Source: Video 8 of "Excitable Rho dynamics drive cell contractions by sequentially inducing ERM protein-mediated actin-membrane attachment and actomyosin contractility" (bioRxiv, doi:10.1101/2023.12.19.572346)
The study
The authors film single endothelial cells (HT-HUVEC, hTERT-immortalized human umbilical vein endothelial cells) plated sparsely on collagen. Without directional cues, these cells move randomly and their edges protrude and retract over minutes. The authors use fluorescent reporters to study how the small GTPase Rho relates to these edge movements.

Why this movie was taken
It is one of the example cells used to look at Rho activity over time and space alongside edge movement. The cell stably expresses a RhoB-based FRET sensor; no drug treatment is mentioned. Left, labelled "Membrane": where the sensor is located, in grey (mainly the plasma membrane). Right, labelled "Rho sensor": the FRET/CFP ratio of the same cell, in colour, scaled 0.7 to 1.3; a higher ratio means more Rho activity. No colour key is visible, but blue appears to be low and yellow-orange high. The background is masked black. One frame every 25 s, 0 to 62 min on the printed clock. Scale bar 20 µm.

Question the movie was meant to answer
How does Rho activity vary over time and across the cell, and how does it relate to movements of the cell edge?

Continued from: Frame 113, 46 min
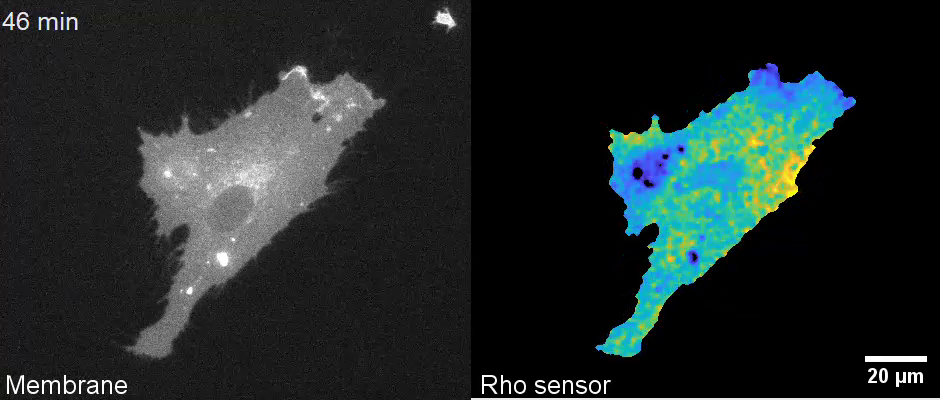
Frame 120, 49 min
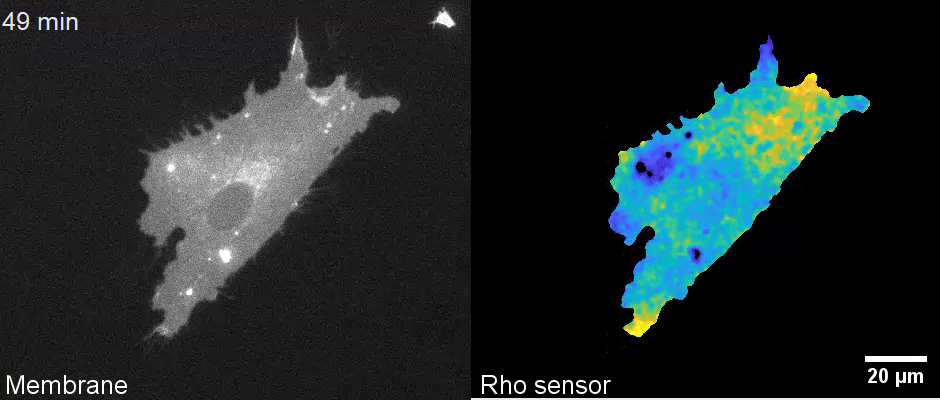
The cell is retracting its tail while its leading end splits into separate protrusions. In the lower lobe's foot, Rho climbs by about 47 min with the tip almost in place and is near maximum by 48 min; the foot then pulls in, roughly 10 µm overall. This again fits ROCK–myosin tension building before adhesions release. The adjoining shaft drops to low Rho and widens, so contraction appears confined to the tip; membrane drawn up from it or renewed actin assembly could fill the sides.

The two upper lobes, which I described as spreading together, now part. One extends a narrow, low-Rho spike about 9 µm, and the corner advances about 5 µm at low Rho. The margin between them is already indented around 47 min, before Rho peaks there, so Rho may reinforce that withdrawal. The flank's high Rho fades as its edge straightens.

The puncta-bearing lobe's top corner, previously carrying a high-Rho patch, retreats about 6–7 µm, while a low-Rho bud swells at its lower corner.

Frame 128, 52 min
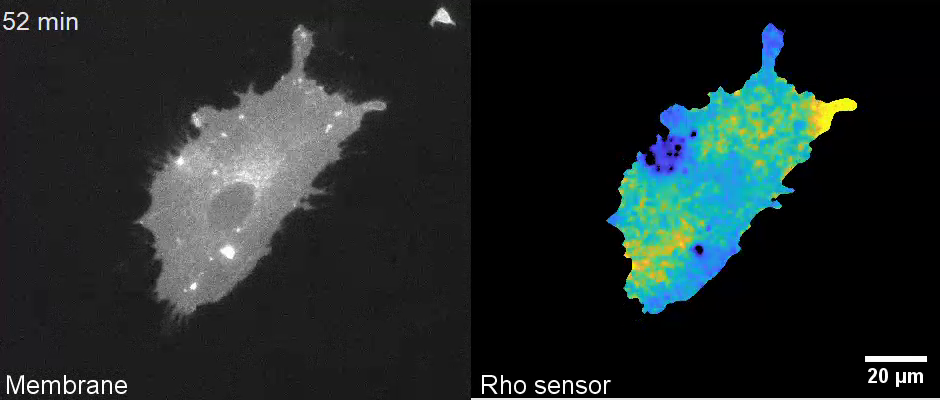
The cell is reabsorbing its tail into the main body, reversing the pinching I described earlier. The low-Rho bud and the widened, low-Rho shaft grow toward each other and close the notch by about 51 min, probably through Rac–Arp2/3 actin assembly. Only then does higher Rho build inside the joined region and reach its margin by 52 min, possibly preparing tension there. The foot's Rho peak fades by 50 min, yet the tail end still shortens about 8 µm overall, and its underside returns to low Rho and smooths.

The upper corner lobe switches from low to near-maximal Rho by 50–51 min. Its tip narrows and withdraws only about 4 µm, so contraction may still be working against adhesions.

The neighbouring spike stays low in Rho, gains about 4 µm and ends in a ruffling knob. Two low-Rho fingers beside the puncta widen into one lobe, while the adjacent puncta-bearing corner pulls in, leaving fibres, without a strong Rho peak.

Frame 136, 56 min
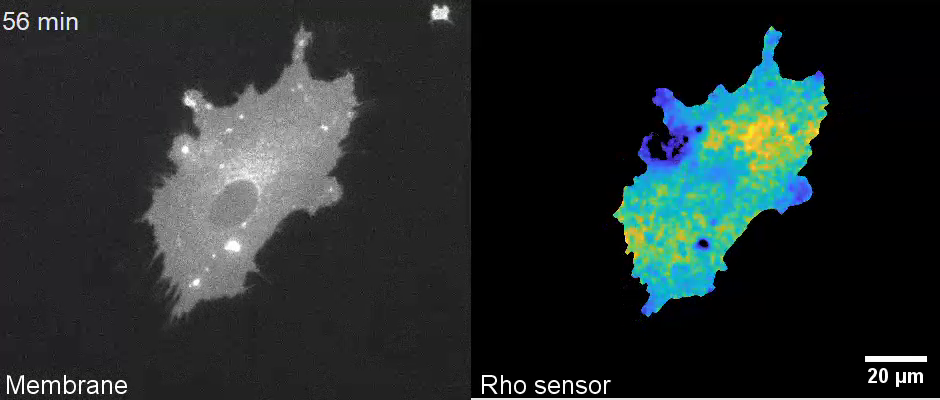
The cell is finishing the collapse of its upper corner and starting new growth on both sides of it. The high-Rho spike that had barely shortened now withdraws about 8–9 µm and is absorbed by 55 min, its Rho peak fading as it goes. This supports the earlier reading that tension builds before adhesions let go. Beside it, a low-Rho protrusion appears at about 54 min and gains several micrometres.

A low-Rho lobe also swells from the flank, reaching about 8 µm. It briefly folds into a bright ruffle at 55 min and then respreads, probably through Rac–Arp2/3 assembly. High Rho meanwhile builds in the interior between these sites, not at the edge.

The tail's low-Rho underside ruffles, then pulls back a few micrometres as its Rho returns only to average. In the rejoined region, Rho eases in the interior but stays moderately raised along the outer margin, which becomes fibre-fringed and draws in by only 1–2 µm; tension may be building there against adhesions that still hold. The puncta-side bud extends about 5–6 µm, and the top spike tapers without lengthening.

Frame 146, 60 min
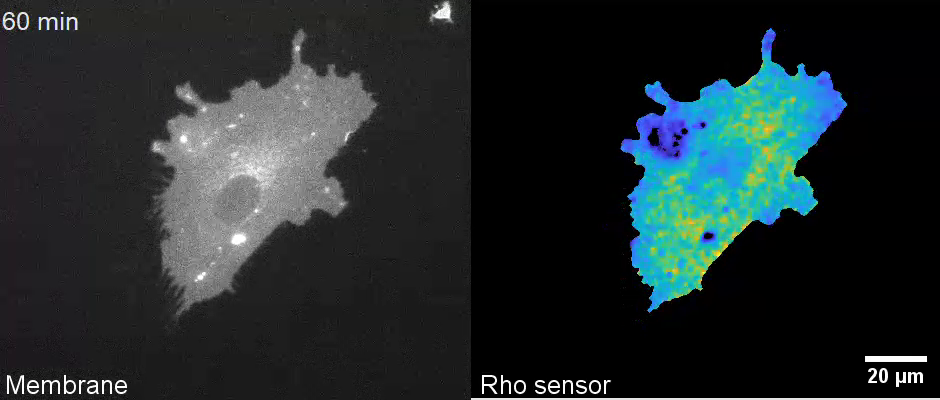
The cell is rebuilding its leading corner while trimming its tail, restoring a long axis. At 56–57 min, high Rho fills the interior behind the upper corner and reaches patches of its margin, yet the edge holds. By 58 min Rho has fallen there, and the corner then advances about 6 µm as a broad, low-Rho, ruffling lamellipodium, probably through Rac–Arp2/3. Loss of Rho again comes before most of the growth, so this interior rise did not commit the edge to contract.

The margin beside the nucleus, on the puncta side, does the opposite: Rho is high there through 57 min, and the edge creeps in about 4–5 µm, leaving fibres, while Rho subsides. The tail's underside also draws in a few micrometres as Rho narrows to a strip along it, consistent with ROCK–myosin tension straightening that edge.

The flank lobe stops spreading and turns angular as its Rho reaches average. The puncta-side bud extends about 6 µm, still at an unreliable ratio.

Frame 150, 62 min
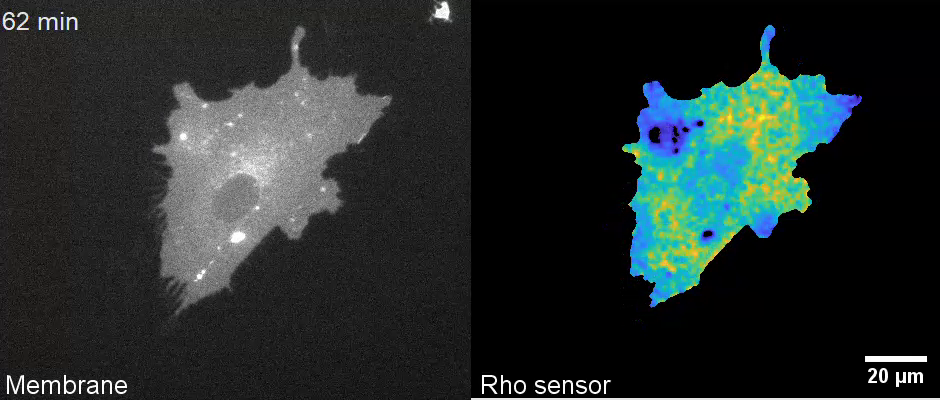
The cell ends the movie with low-Rho outposts still growing around a strengthening high-Rho interior. The leading corner advances another 5 µm or so at persistently low Rho but narrows to a point, while Rho rises behind it and spreads to the now jagged top margin. In the angular flank lobe, Rho climbs from its rim by 61 min and fills it by 62 min, with only 2–3 µm of withdrawal. If earlier lobes are a guide, it may be primed to collapse, though interior rises have also faded harmlessly.

Right beside it, a low-Rho bud ruffles at 61 min and then pushes out about 5 µm, probably through Rac–Arp2/3. Near the puncta, one bud broadens at its base while its neighbour thins as its tip gains Rho.

Across the hour, low Rho accompanied most protrusion, and local Rho peaks often preceded or sustained retraction. Exceptions in both directions suggest that adhesion and existing tension also decide the outcome.

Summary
Without external cues, this endothelial cell runs its edge as a set of semi-independent sectors. Each cycles between low-Rho protrusion, probably pushed by Rac–Arp2/3 actin, and withdrawal, often with high Rho, probably through ROCK–myosin tension. None of these partners, nor the GEFs and GAPs that presumably set the local balance, is imaged here; in another cell of the study carrying a Rac sensor, advancing edges had raised Rac activity. Gains and losses balance: spread area stays within about 5% of 3,240 µm², and the cell centre ends only about 14 µm from its start.

At 0–3 min a small lobe gained Rho, then collapsed. The large lower lobe's Rho built from 5 min and peaked near 8 min as it withdrew; retreat continued through 10 min as Rho declined, and the lobe regrew at low Rho by 16 min. The notch-facing front spread at low Rho (10–16 min), gained Rho by 19 min and collapsed by 22 min. The corner lobe grew at low Rho (22–27 min), then gained Rho and collapsed by 34–36 min. The cell elongated by 46 min, retracted its tail foot (46–49 min) and reabsorbed part of the tail (49–52 min). At 62 min low-Rho outposts still surrounded a high-Rho interior, so no stable front had been established.

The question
The movie answers it partly. Rho activity varies within minutes and over a few micrometres: at 14 min a low-Rho spreading front sits beside a near-maximal-Rho, withdrawing tip. Fast-advancing edge is almost never high in Rho. Where protrusion turns into retraction, Rho at the edge on average starts to rise about a minute before the turn, but most of the rise comes during withdrawal, peaking about 2 min after it begins; part of this may arise because a retreating edge moves toward higher-Rho interior. Single lobes show the early part clearly: the corner lobe is high in Rho but still extended at 30 min and gone by 36 min, and the tail foot follows the same order at 46–49 min. In other cells, too, high RhoA activity precedes retraction (PMC8942371), and in nocodazole-treated endothelial cells zones of RhoB activity precede contraction (PMC4857094).

The link is not strict. Some edges withdrew without a strong Rho peak (puncta-side flank, 0–3 min; puncta-side corner, 31–34 min), and some Rho rises faded without retraction (upper corner, 56–58 min). One unperturbed cell shows correlation and timing, not cause.

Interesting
1. Falling Rho tends to precede growth. Averaged over edges that switched from retraction to protrusion, Rho was already declining for 2–4 min before the turn; the flank (26–28 min) and leading corner (57–60 min) show it singly. Rho shut-off may release tension and permit Rac activity. Moderate confidence; test by imaging Rho and Rac together, and by switching Rho off locally with an optogenetic GAP.

2. The delay between Rho activation and withdrawal varies: about 1 min in the early small lobe and the tail foot, 2 min in the notch-facing knob, 3 min in the corner lobe, and about 4 min in the upper corner spike (50–54 min). Adhesion strength may set the delay. Moderate confidence in the timing, low in the cause; test with paxillin and myosin imaging, traction-force measurement and varied collagen density.

3. The bright puncta keep a very low ratio throughout, while the membrane around them changes, rising to near average when that lobe stalls or retreats. Bright spots also look low in the study's Rac-sensor cell, so the puncta themselves probably distort the ratio, for instance if they are acidic vesicles that dim the FRET acceptor; the changing surround may be real Rho. Moderate confidence; test with a FRET-dead sensor, a relocation-type Rho reporter and endosome or lysosome markers.

